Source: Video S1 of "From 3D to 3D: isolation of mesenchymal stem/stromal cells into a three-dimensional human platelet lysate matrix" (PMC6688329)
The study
The authors test ways to freeze small pieces of human abdominal adipose tissue and, after thawing, to obtain mesenchymal stem/stromal cells (MSCs) from them in a soft 3D gel instead of on flat plastic.

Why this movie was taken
It is a time-lapse of a piece of human adipose tissue (cut to about 5 x 5 x 5 mm) embedded between two layers of PLMatrix, a hydrogel of polymerized human platelet lysate (10% in MEM alpha), kept at 37 °C. The gel is meant to serve as both adhesion matrix and nutrient supply. The tissue was probably frozen without cryoprotective medium and thawed, but this is not stated for the movie. Single panel, greyscale transmitted light; no stain or fluorescent marker is mentioned. The caption gives 48-104 h after embedding; the printed clock reads 56.8 h in the first usable frame and 103.4 h in the last. Frame interval and scale are not given. No structures are labelled in the frames.

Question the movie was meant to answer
Do cells from the tissue enter the surrounding gel during this period, and if so, when and where?

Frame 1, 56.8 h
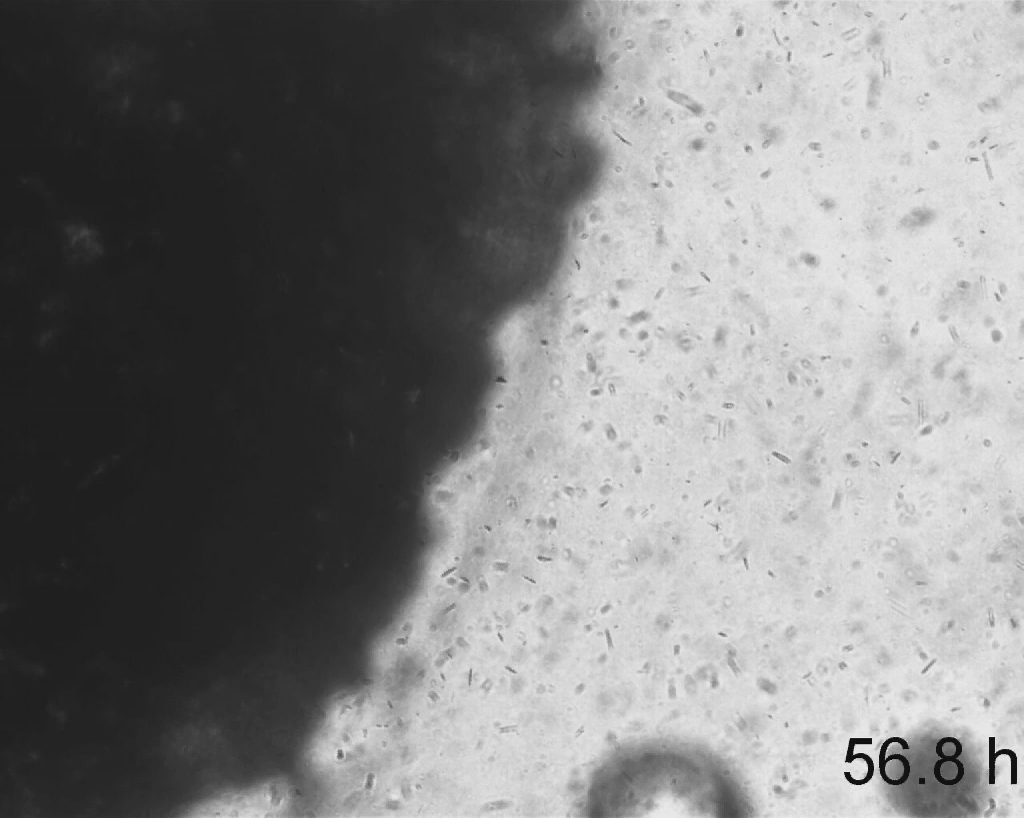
The piece of fat is a packed mass of lipid-filled adipocytes, threaded with collagen and small vessels. Its lipid and thickness probably block most of the light, so the cells inside cannot be seen. In adipose tissue generally, MSCs are a minority that lie mainly around vessels and in the stroma between adipocytes. Injury and growth factors such as PDGF can draw them out. The platelet-lysate gel should supply such factors along with a fibrin-rich mesh, which stromal cells typically grip through integrins and loosen with proteases as they crawl. The experiment asks whether any cells survived and can make that crossing. If this piece was frozen without cryoprotectant, ice would probably have killed many, leaving few founders.

At 56.8 h, the tissue has no recognizable outgrowth: its margin is ragged but carries no spindle-shaped cells or branching processes reaching into the gel. The many short rods and small plates are probably crystals or other gel inclusions, because they are straight-edged and lie far from the tissue as well as beside it. Rounded cells could hide among them, and only movement or shape change would reveal these. Migrants may still be working through the tissue, out of sight, so this frame cannot separate delay from cell death.

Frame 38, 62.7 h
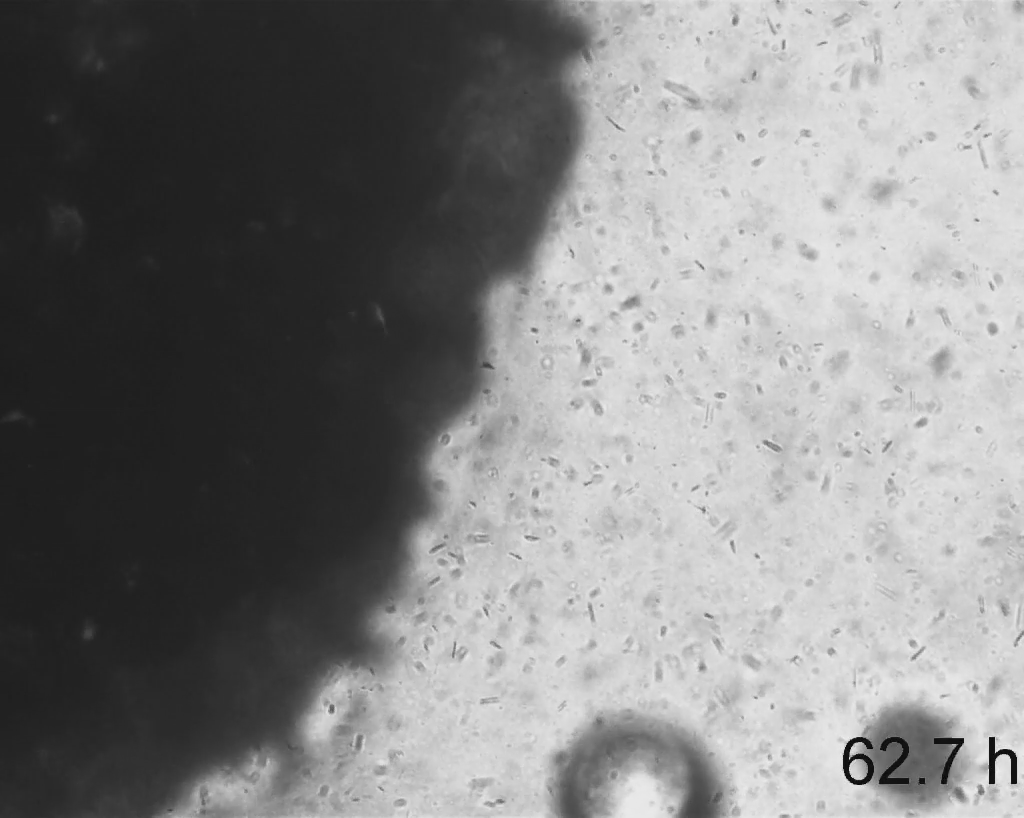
No cell has recognizably entered the gel by 62.7 h, so any surviving stromal cells are still inside the tissue or too rounded to pick out. The rods and plates beside the margin keep their shapes and mutual spacing for about six hours, apart from a drift shared by the whole field. This strengthens the view that most are inert inclusions, and gives no sign of cells pulling strongly on the gel, since traction would draw nearby inclusions toward the tissue.

The tissue itself is not completely static: its upper edge changes gradually from two knobs with a notch between them to a smoother bulge, and the faint light-transmitting spots within it shift. Fat lobules may be settling or lipid moving as damaged adipocytes give way. Contraction by living stromal cells could also reshape the edge, so this does not prove viability. In adipose explants generally, outgrowth often takes days, because cells must first loosen from their matrix and reach the surface, so its absence here does not yet indicate death.

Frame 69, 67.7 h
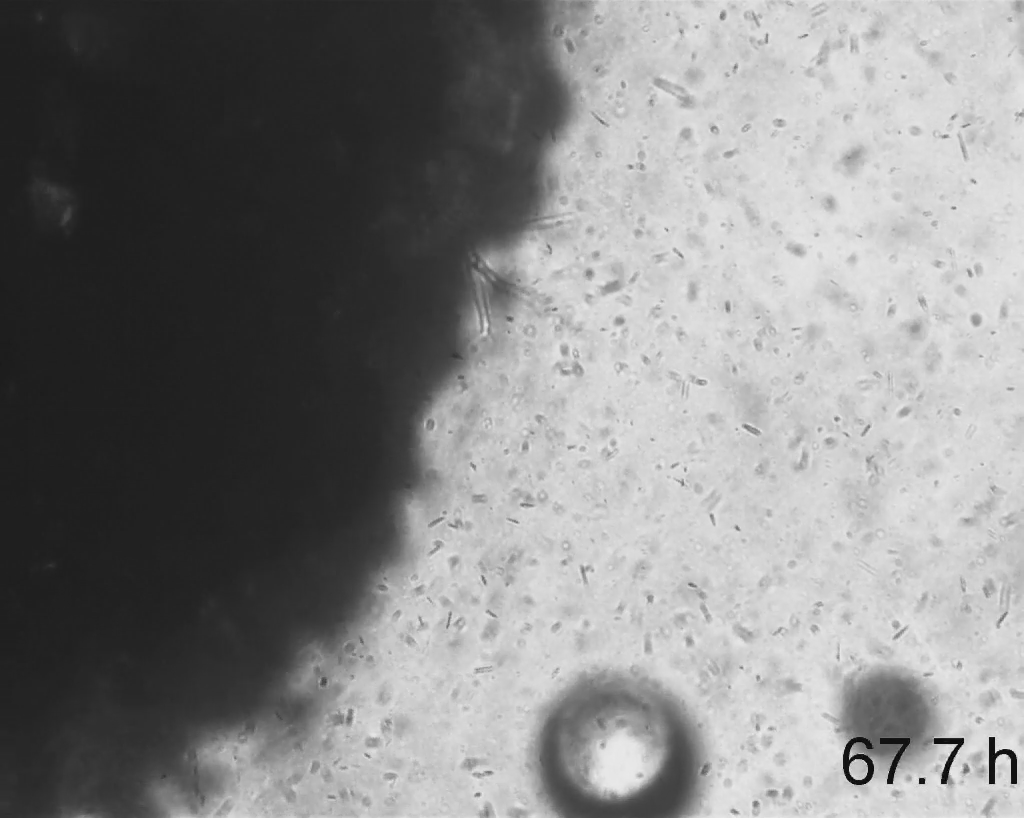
Stromal cells are probably starting to leave the tissue, the first sign that some survived. The tip of a fine process shows in the recess below the upper bulge at about 63.3 h, well under an hour after the margin still looked bare, and lengthens along the margin. A second process joins it near 66 h. By 67.7 h the two diverge from nearly one point, one running along the margin and the other angling into the gel, while a third projects from the underside of the bulge. This stepwise lengthening and splaying fits MSC-like cells or fibroblasts, which typically polarize by pushing actin-rich protrusions along fibrin and gripping it through integrins. Collagen fibres bared as the edge shifts could look similar, and without a marker MSC identity remains unproven.

The exit is local: the rest of the margin has no clear spindles, and nearby inclusions largely keep their spacing, so there is no obvious large-scale pull on the gel. The recess may lie over a vessel or stromal septum, giving cells a short route out. Whether whole cell bodies have crossed is not yet clear.

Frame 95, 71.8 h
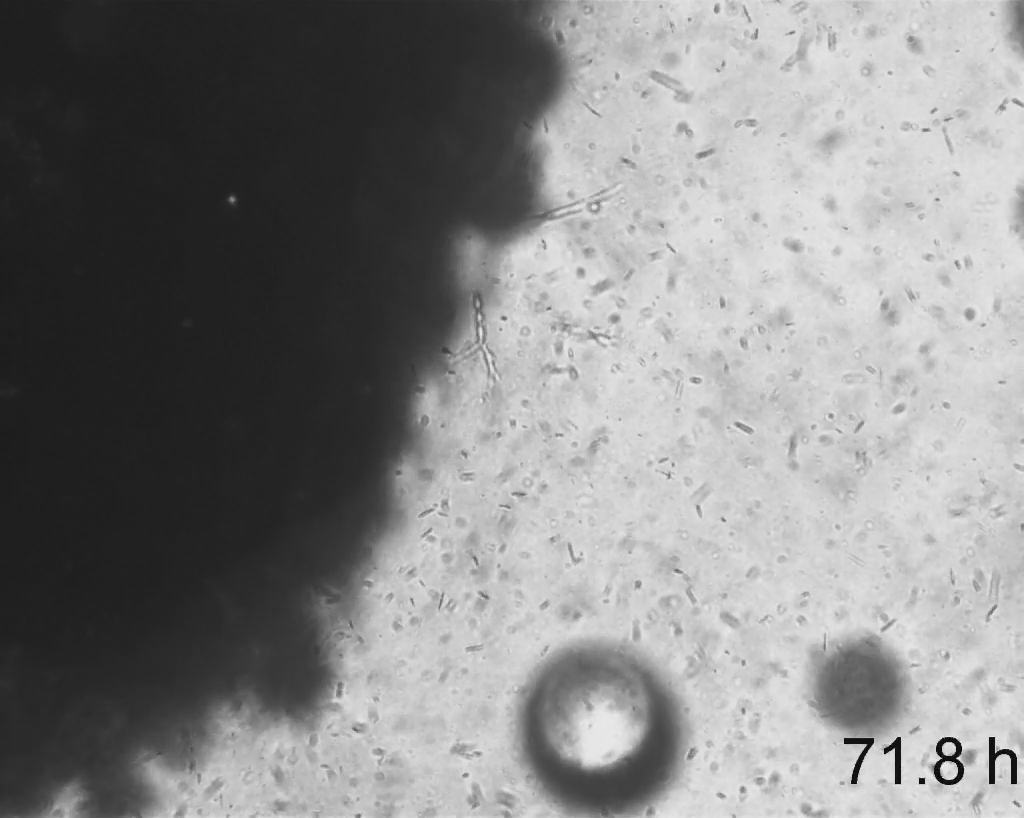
Stromal cells are now leaving the tissue, which answers the earlier question: at least one whole cell, probably two, has pulled free of the recess. The cell angling into the gel detached first, by about 69 h, and has moved outward roughly one body length. The one along the margin kept its rear end in the recess while its front bent and lengthened, then let go after about 70.4 h, moved down and forked. Front extension before rear release fits mesenchymal crawling, in which actin pushes the front, integrins grip fibrin and myosin retracts the rear. It makes bared collagen fibres unlikely. The fork is probably one cell testing two paths, though overlapping cells could look similar.

The third cell still reaches back to the bulge but extends much farther into the gel. No other exits are clear, so few cells seed this outgrowth so far. Near and far gel inclusions slide by about the same distance, and the tissue margin slides the same way, so the whole preparation is drifting; this shows neither gel compaction nor cell traction.

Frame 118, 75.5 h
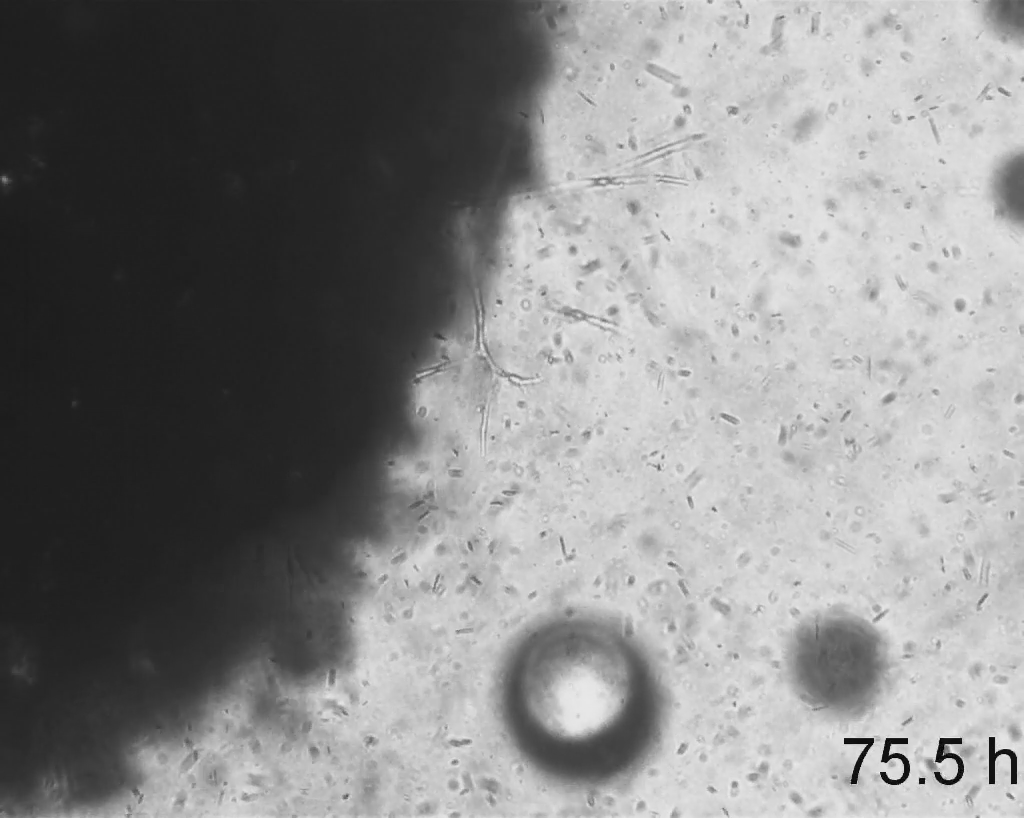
Outgrowth is gaining cells and direction: the recess now releases a probable second wave of stromal cells along the path of the first. After about 73 h, the original upright stem fades. From about 74 h a new process comes down from the recess to the same junction, and by 75.5 h it curves outward into the gel. The followers may be using fibrin already loosened by the leaders' proteases, though this is a guess.

The former fork splits into separate spindles, one pointing back to the tissue and one crawling away along the margin. This favours several overlapping cells over my earlier reading of one cell testing two paths; division is possible but was not clearly seen.

The cell under the bulge advances farthest, trailing a faint connection to the tissue, and its front splays into two arms, or a second cell has joined it. The earlier escapee barely moves relative to the gel. Lobes along the lower margin also bulge, but without clear spindles; adipose tissue settling could explain this.

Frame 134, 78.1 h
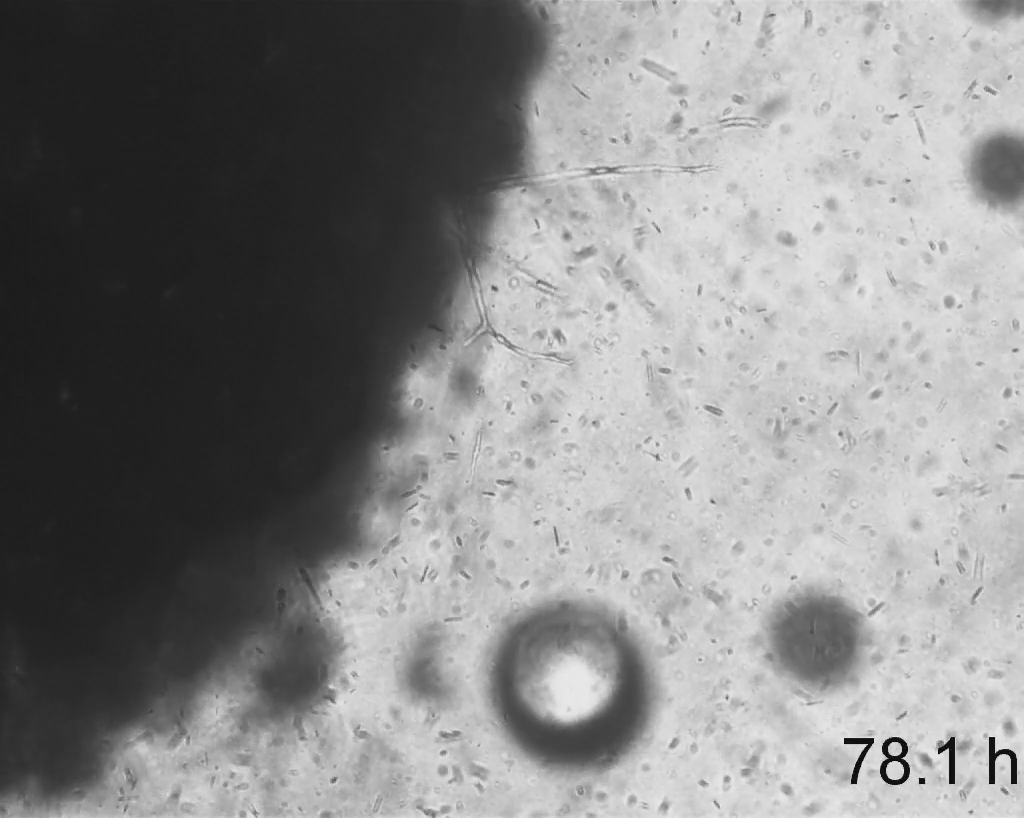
The outgrowth is turning from a tethered bundle into separate migrants. The two arms under the bulge were two cells: the upper one pulls away by about 76.3 h and by 78.1 h is a spindle ahead of its partner, which still reaches back to the tissue. Division could also have produced the pair, but no rounding was seen.

At the recess, the end of the outward process lets go of the junction around 76.3 h and sits alone in the gel as a short body. Within about half an hour a process from the tissue reaches it again, and the joined arm then lengthens, so this arm probably contains a leader and a follower. The crawler along the margin lets go of the junction and moves on. The earlier escapee resolves into two collinear bodies near 76 h. The inner one slips back to the recess by about 77.3 h, and the outer one then shortens and slides back too, so migration is not purely outward.

Dark spindle-like processes appear on the lower lobe from about 77.5 h and sharpen by 78.1 h, perhaps a second exit. Blurred bodies nearby could be cells in another plane or released fat.

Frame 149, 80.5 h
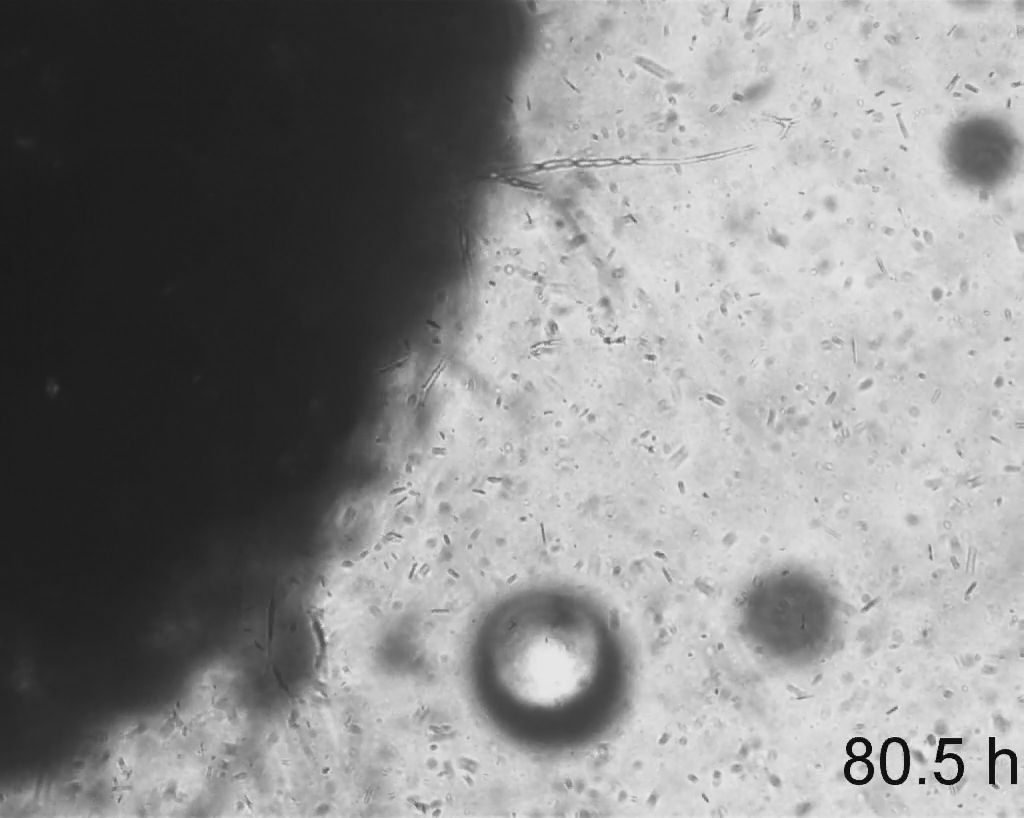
Stromal cells now have a second exit, and the path under the bulge is lengthening into what looks like a chain. The dark processes on the lower lobe, first seen near 77.5 h, keep lengthening, and by 80.5 h several curved ones hug its surface. This makes cells more likely than the fat or debris considered for the blur nearby, although bared collagen fibres could look similar.

Under the bulge, the leader moves outward relative to the gel and contracts into a small branched form, perhaps while choosing a new direction. Its partner's front also advances, while the part behind becomes knotted, with a short new process beside it. Followers probably share this track, which the leaders may have loosened.

At the recess, the branched junction breaks up at about 79.7-79.9 h. Its outward arm parts into two short bodies with a clear gap between them, each shortening, so the arm was probably two cells in line and both are now loose in the gel. One spindle lies along the margin. Blurred streaks nearby suggest cells in other planes.

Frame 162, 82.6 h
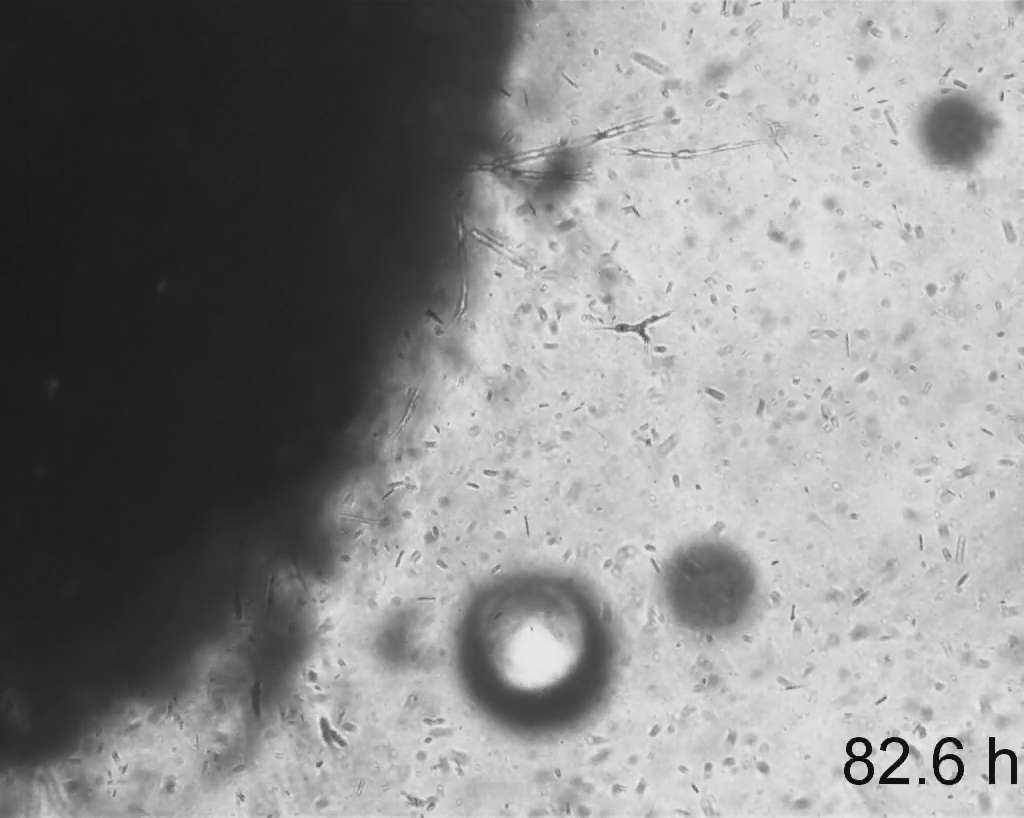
Outgrowth is speeding up and widening: several cells let go while new ones emerge. Under the bulge, the partner pulls its rear free of the tissue by about 82.2 h and becomes a separate spindle, with its front now beside the branched leader, which has barely advanced. From about 81.4 h another process diverges from the same exit and lengthens into the gel, so this route keeps supplying cells.

Beyond the recess, the two loose bodies find each other again. A thin line spans them at about 80.8 h, the rear one draws up to the front one by about 82 h, and together they make a three-armed shape that moves outward. The shape is therefore probably two touching cells, although one cell reeling in a swollen tail could look similar.

New spindles appear along the margin just below the bulge after about 81.4 h. At the lower lobe, a curved cell shortens, thickens and moves off its surface, making collagen fibre unlikely. Near 82.1-82.4 h it meets a second spindle coming off the lobe, and the two overlap in a V. The darkening blurred body under the bulge could be out-of-plane cells or released fat.

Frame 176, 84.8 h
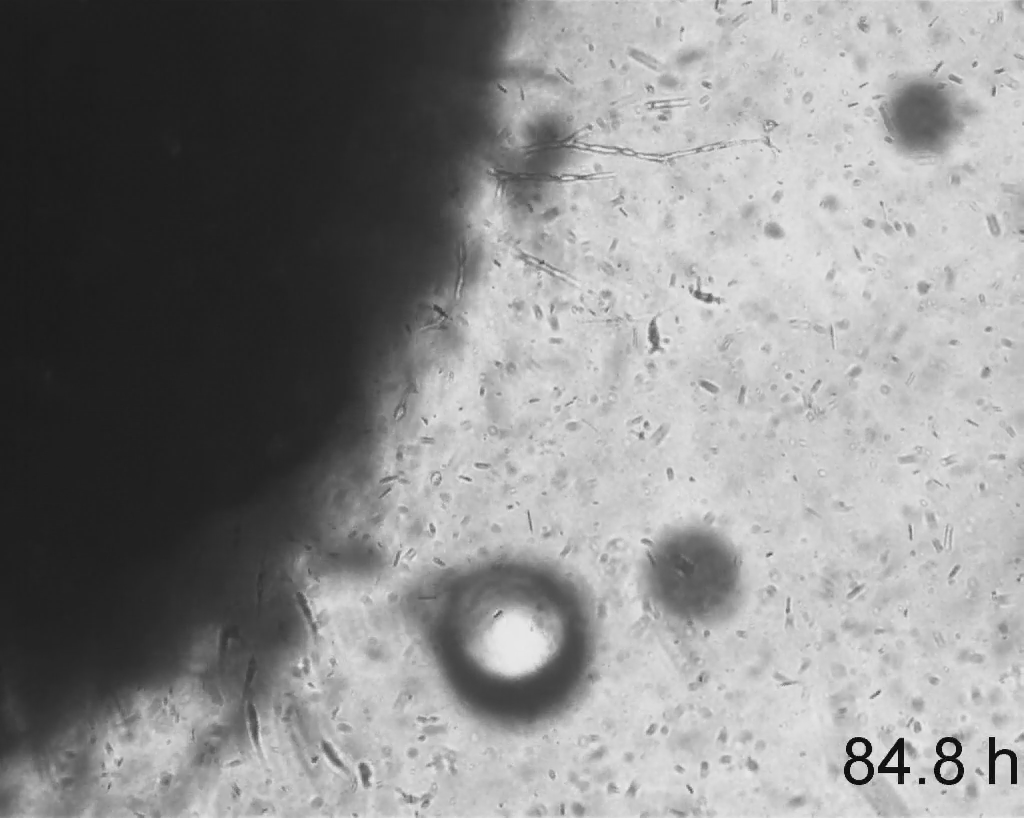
Stromal cells are rounding up below the recess, probably to divide. A slender spindle there shortens after about 84.5 h, and by 84.8 h it is a small round body; another spindle on the margin beside it has also drawn up into a drop. Mitotic cells commonly round, but retraction alone can look the same, so what emerges from them must decide.

Two other pairs are better read as cells meeting and parting. Beyond the recess, the two bodies in the three-armed shape become distinct by about 83.1 h and lie apart as compact cells by 84.2 h. At the lower lobe, the two spindles that overlapped near 82.4 h separate by 82.7 h: two went in and two came out. One of them rounds near 83.4-84.2 h and then stretches again without splitting.

Under the bulge, one spindle breaks away ahead, while followers line up behind the stalled leader and its partner in a nearly continuous chain. Another process still extends from the tissue. The spindle below the bulge crawls outward, and more spindles emerge at the lower lobe. Tissue and gel continue to drift together, with far inclusions gaining only slightly on near ones, so any compaction is weak.

